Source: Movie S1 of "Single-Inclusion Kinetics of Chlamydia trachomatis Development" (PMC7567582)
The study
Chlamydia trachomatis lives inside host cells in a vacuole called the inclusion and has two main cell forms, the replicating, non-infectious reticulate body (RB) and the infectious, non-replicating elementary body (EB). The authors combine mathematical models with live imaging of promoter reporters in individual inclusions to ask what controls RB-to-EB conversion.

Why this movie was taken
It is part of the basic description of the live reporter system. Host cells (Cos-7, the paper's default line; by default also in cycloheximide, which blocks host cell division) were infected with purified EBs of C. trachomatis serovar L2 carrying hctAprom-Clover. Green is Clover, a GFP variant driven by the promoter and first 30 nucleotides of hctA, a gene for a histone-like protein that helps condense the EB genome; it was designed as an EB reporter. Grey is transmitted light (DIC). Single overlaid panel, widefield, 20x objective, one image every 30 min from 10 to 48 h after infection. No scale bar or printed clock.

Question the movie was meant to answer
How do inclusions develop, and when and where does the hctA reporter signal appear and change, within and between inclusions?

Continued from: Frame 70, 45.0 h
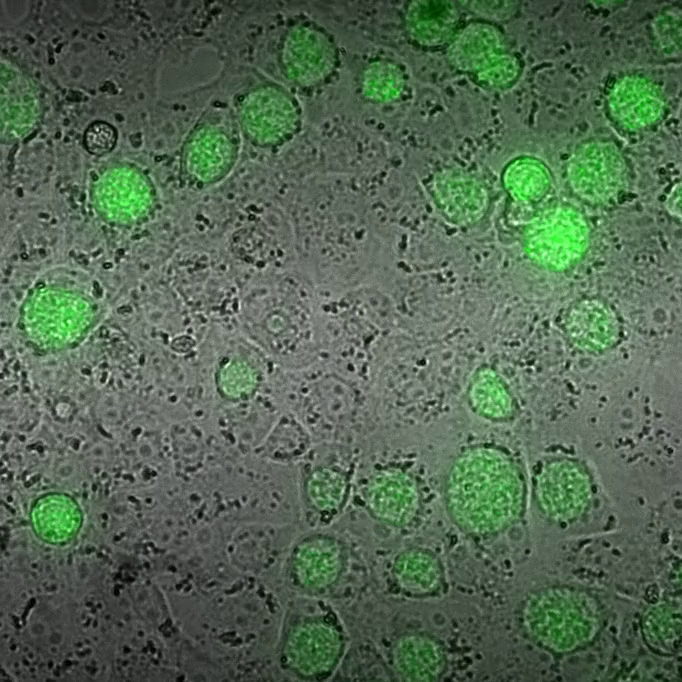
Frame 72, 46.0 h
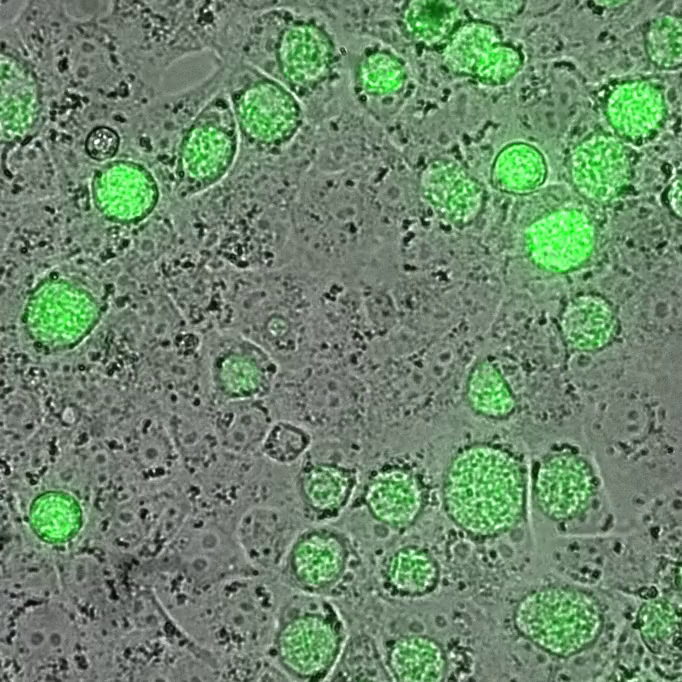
The rounded host's chlamydiae remain packaged, so its crisis has not ended in visible lysis. The granular, Clover-free body beside it is gone by 45.5 h, apart from a small clear bulge on the ball's lower side, while the Clover-filled ball shifts, widens slightly and keeps a sharp edge with only a thin rim through 46.0 h. The lost body may have been a bleb that retracted, or host debris that detached or was engulfed. An early extrusion remains possible, but the ball has not clearly left the sheet, and the thin rim could still be host cytoplasm. Clover does not spread around it, so there is no sign of bacterial release.

The bright inclusion below changes from round to angular by 46.0 h, perhaps deformed by tension as its host reshapes. Near the centre, a small Clover-negative host draws in from a triangle to a compact, four-sided body, so contraction is not confined to visibly infected cells.

The tiny late inclusion persists and its Clover now spreads over several grains across a slightly wider disc, so it is probably still growing slowly. Stronger Clover everywhere at 46.0 h accompanies a brighter, refocused field, and so is not an hctA surge.

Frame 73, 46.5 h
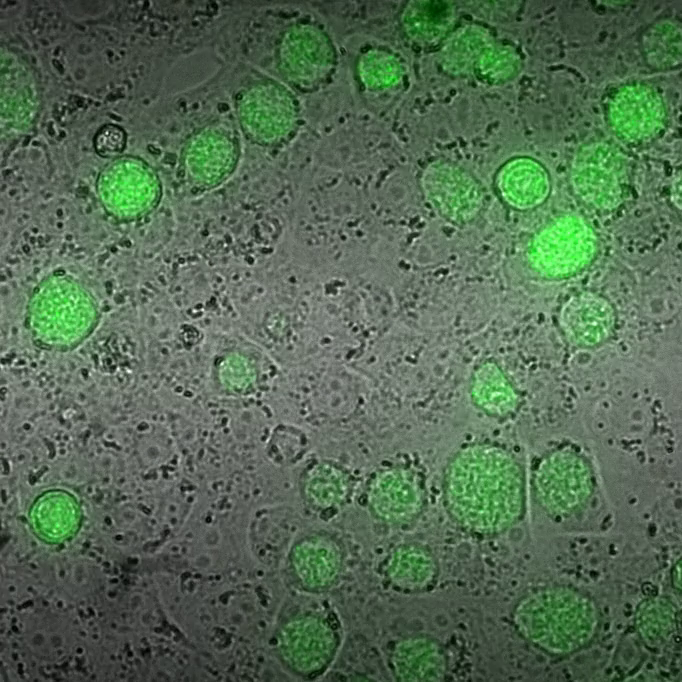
The chlamydiae show no new step in conversion over this half hour; what changes is mainly the mechanics of the hosts around them. The bright inclusion beneath the rounded host loses its corner and relaxes into a smooth oval. Its angular shape at 46.0 h was therefore temporary, consistent with a flexible inclusion yielding to shifting host tension rather than starting to break. The Clover-filled ball above it moves only slightly and keeps its sharp edge, with no spread of Clover, so release is still not seen and extrusion remains unproven.

The compact ball at the lower left also stays sealed. Both again show concentric rings, as in earlier darker frames, an optical effect that suggests rounded bodies standing above the flat sheet, not layered bacteria. Near the upper left, the Clover-negative sphere that formed around 40 h now touches an inclusion-bearing cell; having stayed compact for about six hours, it is probably a dead or dying host.

The tiny late inclusion loses its crisp ring, but its Clover covers a wider patch than at 45 h; growth and refocusing could both contribute. Weaker Clover in many inclusions accompanies darker, uneven illumination and refocusing, so it does not show hctA declining.

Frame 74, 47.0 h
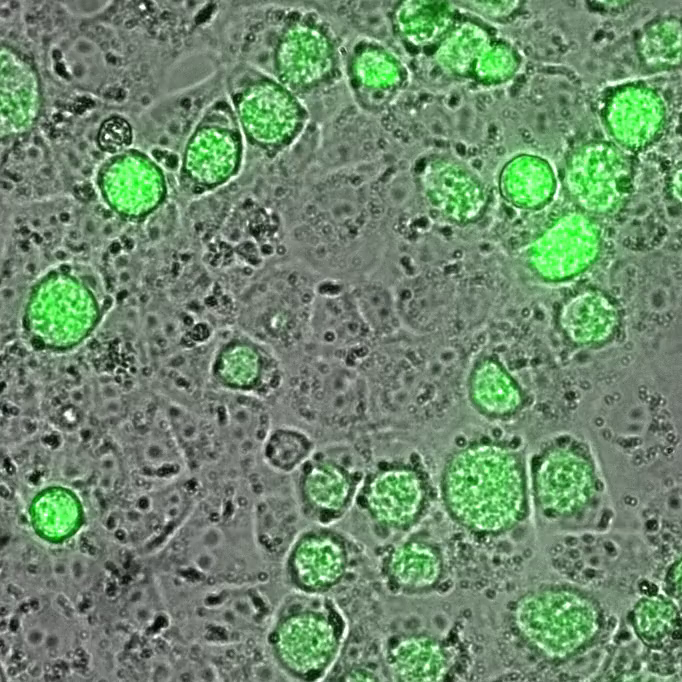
The chlamydiae remain sealed in their inclusions at 47 h, with no new step in conversion: every Clover-positive inclusion keeps its grainy filling, and both compact balls keep sharp edges with no Clover spreading outside. Stronger Clover and bolder outlines everywhere come with refocusing and brighter illumination, so they do not show an hctA surge. The loss of the concentric rings fits the same cause.

This focal plane shows how much host space the bacteria now occupy. Several hosts in the upper left and lower middle are reduced to a thin cytoplasmic rim with granules pressed around the inclusion, yet their edges still look intact.

The bright inclusion below the rounded host looks pointed again on one side, so I should withdraw its relaxation at 46.5 h as clear evidence of changing tension; focus could explain both shapes. The tiny late inclusion now shows a small refractile spot with Clover beside it. The Clover-free vacuole to its lower left turns equally refractile, so this look is focus. The Clover patch stays as wide as at 46.5 h, wider than at 45 h, which fits slow growth.

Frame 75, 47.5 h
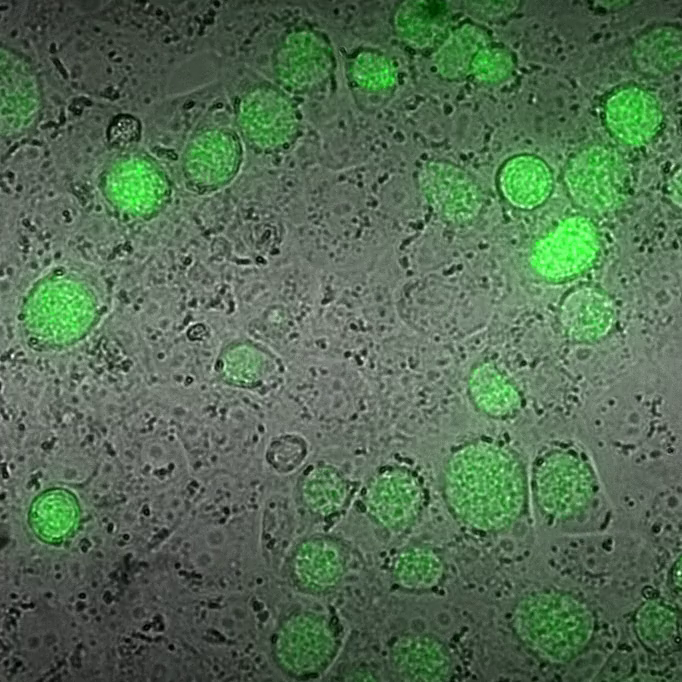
The chlamydiae stay enclosed through 47.5 h, with no visible new step in conversion. Every inclusion that held Clover still holds it, and both compact balls keep sharp edges with no signal spreading around them, so neither lysis nor extrusion is shown. Dimmer Clover in most inclusions comes with a darker, refocused field and does not show hctA declining.

The clearest host change is in the small Clover-negative cell near the centre. It loses the corner that pointed toward its infected neighbour and looks nearly round, as if continuing the contraction seen at 46.0 h. Cortical tension against weakening adhesions could do this and could precede death, but the focus changed in the same step and may smooth its outline. Its edge is intact and it has not fragmented.

The tiny late inclusion is again a small, pale disc with faint Clover, so its refractile look at 47.0 h was probably focus. It remains far smaller than its neighbours, which shows how unevenly inclusions still progress in one shared medium.

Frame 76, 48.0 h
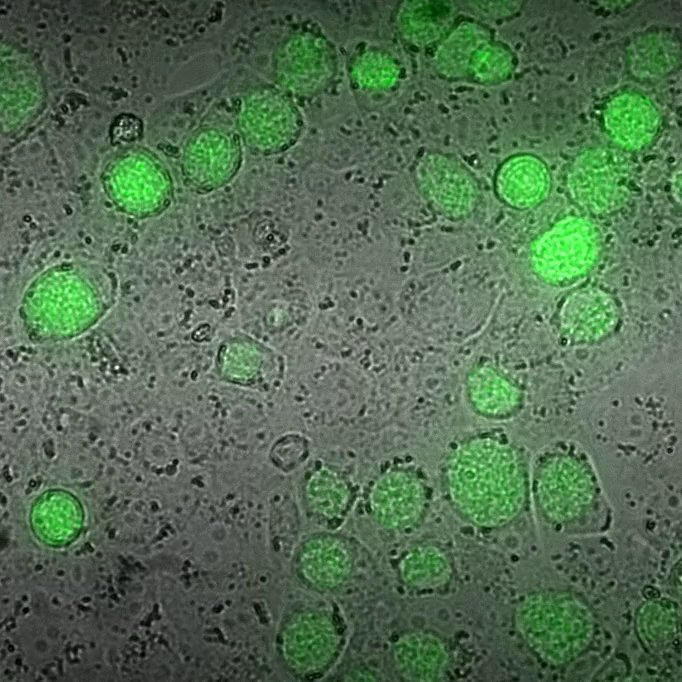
The chlamydiae finish the movie at 48 h still packaged, with no new step in conversion over this half hour. All inclusions remaining in view keep grainy Clover, and both compact balls stay sharply bounded, so neither lysis nor extrusion is demonstrated. Persistent Clover may partly be stored protein, so it does not prove that hctA is still active.

The large left-hand inclusion changes from nearly round to a blunt, angular oval, with clear host cytoplasm along one side. Its host is probably reshaping under tension around a flexible inclusion, though refocusing sharpens the edges. The small Clover-negative cell near the centre is compact and slightly cornered, still intact.

The tiny late inclusion is still faint and small, about 20 h behind the first positives, but it has not stalled: its Clover covers roughly twice the width it did at 43 h and adds up to more. Conversion therefore begins and progresses inclusion by inclusion, even in a shared medium.

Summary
Chlamydia trachomatis multiplies as RBs inside a host-derived inclusion, then converts part of the population into EBs. The hctA promoter reports entry into that late program. From 10 to 20.1 h no host cell shows Clover, fitting growth without detectable conversion. Some smooth perinuclear vacuoles seen at 16–18 h were young inclusions: one widens steadily, roughly doubling by 20 h, and turns positive. The first traces of Clover appear in two inclusions at 20.6 h, in about six by 21.7 h, a dozen by 23.2 h and two dozen by 27.2 h. Inclusions then widen and fill with bright grains; the largest is about three times as wide at 48 h as at 23.2 h and still growing slowly, so net bacterial growth and accumulation of late-gene product overlap. Latecomers turn positive near 28.7, 32–33 and 41 h. Dark granules, probably lipid droplets and vesicles, crowd around the inclusions. From about 38 h one infected host rounds up; another is a compact, Clover-filled ball by 42.4 h, and the first by 45.0 h. No lysis is seen by 48 h, and many hosts never show an inclusion.

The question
The movie answers partly. It clearly shows that hctA expression is delayed, confined to inclusions and staggered: Clover is absent at 10 h, faint in some inclusions at 23.2 h and bright in many at 36.9 h, while one tiny inclusion is still faint at 46.0 and 48.0 h. Inclusions differ in onset, size and growth. Within them, Clover is grainy, without a consistent rim or centre pattern, suggesting that bacteria differ in expression; in one latecomer it is concentrated in the half facing the nucleus, about twice as bright as the other half from roughly 35 to 44 h. However, widefield images at 20x do not resolve single cells or depth. RBs are unlabelled and infectivity is unmeasured, so conversion is inferred. Focus and illumination changes, plus Clover persistence, prevent reading promoter rates or shutdown from brightness.

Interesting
1. One tiny inclusion becomes Clover-positive only near 41 h, about 20 h after the first, and then grows slowly, its Clover covering about twice the width by 48.0 h. It may reflect late entry or slow RB growth. The delay is fairly certain, its cause unknown. Synchronized entry, a constitutive second reporter and genome counts could separate these.

2. Two infected hosts end as compact balls with sealed inclusions (46.0 and 48.0 h). This could be loss of adhesion, host death or early extrusion. A Clover-negative host also blebs and becomes a lasting compact sphere at 38–40 h, so rounding need not be caused by a large inclusion. Rounding is clear, the route is not. Plasma- and inclusion-membrane markers, a death dye and confocal stacks, with myosin inhibition, would distinguish them.

3. At least two Clover-negative hosts divide at 32.8–36.3 h, each with a plate-like bar followed within half an hour by two separated masses, despite the default cycloheximide. The drug may have been omitted or incomplete here, and host cycle state could then contribute to differences between inclusions. I am fairly confident of division and unsure of any link. A chromatin label and a cell-cycle reporter, with and without cycloheximide, would test both.

